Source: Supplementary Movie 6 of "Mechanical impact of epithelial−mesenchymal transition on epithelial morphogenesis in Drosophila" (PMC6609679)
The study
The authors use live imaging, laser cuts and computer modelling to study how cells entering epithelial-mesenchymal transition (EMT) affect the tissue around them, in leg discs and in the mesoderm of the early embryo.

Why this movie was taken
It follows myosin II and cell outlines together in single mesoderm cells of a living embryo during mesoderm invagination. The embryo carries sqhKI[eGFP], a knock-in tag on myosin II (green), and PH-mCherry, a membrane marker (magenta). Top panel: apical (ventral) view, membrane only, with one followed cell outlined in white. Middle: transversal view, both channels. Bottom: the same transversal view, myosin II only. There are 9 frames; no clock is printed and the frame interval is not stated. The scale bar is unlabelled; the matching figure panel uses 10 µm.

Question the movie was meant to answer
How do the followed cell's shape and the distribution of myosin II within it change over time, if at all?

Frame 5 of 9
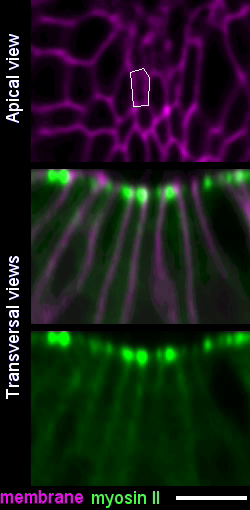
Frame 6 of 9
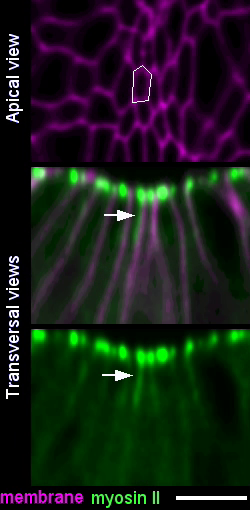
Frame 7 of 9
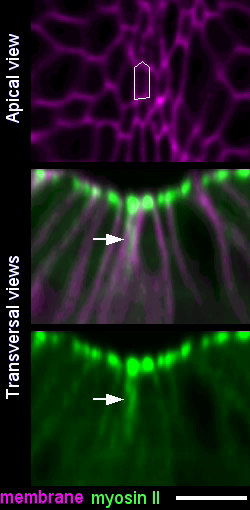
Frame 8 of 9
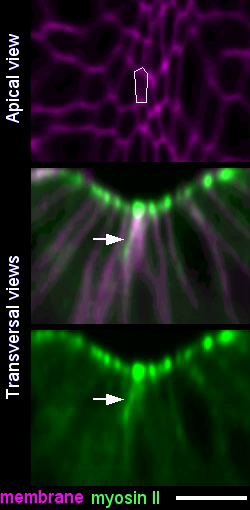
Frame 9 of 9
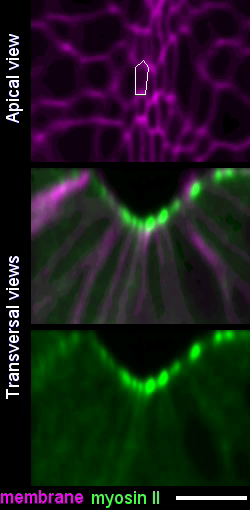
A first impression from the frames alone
Lateral myosin II line builds before and during furrowing, then is gone when the biggest inward step is recorded. Frames: a distinct apical-basal myosin line appears in frame 6, is stronger in 7 and persists in 8. It is nearly absent in 9, while the dip goes from about 5 to about 7 µm, the largest step in the movie. A continuously pulling cable should still be present during the fastest sinking. Inference: the line may be a transient trigger that tips the sheet past a mechanical threshold (buckling), or may disassemble once its load is released, with apical tension or tissue compression completing the fold. An unequal frame interval or a section that leaves the cable could produce the same picture.

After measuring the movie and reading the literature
Fading myosin line is one transient cable
In one slice of one fly embryo a vertical myosin line brightens and then mostly fades during the biggest recorded step of furrow sinking, but the paper already draws this line as transient, and in a second embryo such lines stay plentiful while the furrow speeds up, thinning only at its top speed.

When the ventral cells of a fly embryo fold inward to form mesoderm, some build a vertical myosin line beneath their shrinking apex. The first reader saw one such line build in frames 6-8 and almost vanish in frame 9, when the floor drops most.

What cannot be tested comes first. There is one line, one section and one embryo, no 3D stack, and no cut timed early versus late. Cause is untested.

The picture itself is real. Line prominence goes 74, 117, 116, then 37, close to the 55 of frame 4. Signal above background drops by about 40% just below the floor and over 80% deeper. The last depth step is about 2 µm, against 0.7-1.2 µm in each of the two before. Figure times fit an even 14 s interval. Bleaching is unlikely. However, membrane signal falls along with myosin and the apical field shifts about 1.1 µm, so the section may have partly left the cable. Against that, the section's place in the cell apex resembles frame 7, when the cable was bright. Loss and exit remain unresolved.

Supplementary Movie 4 gives the only other test, again in one embryo. In a box below the floor, lateral myosin is absent in frames 1-10 and covers 11-17% in frames 30-35, as sinking speeds up from 2.7 to 6.8 px/frame. It then falls to 9, 5 and 3% in frames 36-38, at peak speed. The first part speaks against the idea that cables must go before sinking accelerates. The second part speaks for a late decline, though a narrowing furrow and deeper imaging could mimic it. At the depth where Movie 6 ends, Movie 4's lateral myosin is still appearing or at plateau, whichever scale is used. Frame 9 is thus probably not the fastest phase.

The source paper already shows the disappearance: Fig. 4e draws the cable absent at 1'52, and the text calls cables transient and sequential. Fig. 5 shows cables under tension in 11 embryos. Fig. 6 shows that repeated mid-plane cuts after isolation stop invagination in 11 of 12, without saying when the force is needed. The threshold idea was tested in PMC8896829, where myosin becomes dispensable past about 6 µm, yet control embryos keep lateral myosin as constriction proceeds.

The best reading is ordinary: one short-lived cable fades or leaves the plane. What remains open is modest: whether total lateral myosin declines before or at peak sinking speed. Volumetric imaging with tracked cells in several embryos would decide it.

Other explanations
Sub-cases of the best explanation: (a) true disassembly, about 40%: fits 'transient' and short links (median 3 frames among structures linked at least twice; 40 of 89 ended links lasted one frame, so this is a rough lower bound); against it, membrane drops too. (b) section exit, about 35%: membrane and myosin fall together, 1.1 µm shift, new grazing membrane at upper left of frame 9; against it, the section's place in the cell apex in frame 9 is close to frame 7, when the cable was bright (outline tops at rows 60 and 61). Tilt at depth untested.
Lateral myosin as trigger, or withdrawn before other forces finish the fold: about 15% in all forms. For: Movie 4 decline at peak speed; threshold near 6 µm and myosin-independent late folding in PMC8896829. Against: lateral lines persist through acceleration in Movie 4; that paper says lateral myosin is always detectable as constriction proceeds, 8 embryos. Also, repeated mid-plane cuts after isolation stopped invagination in 11 of 12 (Fig. 6f), which shows need but not when.
Bleaching, saturation or display scaling: about 5%. Uneven interval: about 5%.

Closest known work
PMC6609679 (source, opened): same cable, same loss in Fig. 4e; differs only in lacking a comparison with speed.
PMC8896829 (passages opened): nearest for the interpretation. Acute Rho1 inhibition removes apical and lateral myosin; furrows past about 6 µm still fold. Same: a threshold after which myosin is dispensable. Differs: loss is imposed; in controls lateral myosin appears during apical constriction and can always be detected as constriction proceeds (N=8 embryos).
PMC9187723 (passages opened): abrupt furrow as buckling from apical tension, without lateral forces; no cable loss in the passages read.
PMC9081377, PMC3325263: abstracts only. John and Rauzi 2021: seen only as a citation.
Left as new: at most the timing of lateral myosin decline against peak speed, seen in one embryo (Movie 4).

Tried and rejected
My earlier summary that lateral lines remain 'while the furrow sinks fastest' was too broad: the fixed-box test shows they remain during acceleration and thin at peak speed. 'None or one structure before frame 22' was also wrong: the wall-masked count reached 3 in frame 3.
First lateral-area measure in Movie 4 stayed near 11-15% to the end but may include furrow walls; not used. Floor tracking after frame 39 failed. Floor position from the wall mask is uneven at frames 28-33, so speeds come from a check's floor, smoothed in a check. Automatic line finder missed the line in frame 9; row profiles used instead. Outline areas in Movie 6 are usable, but extents in some frames include stray white pixels. Movie 4's bar is unlabelled, so speeds are in pixels and depth matching was tried with two scales.

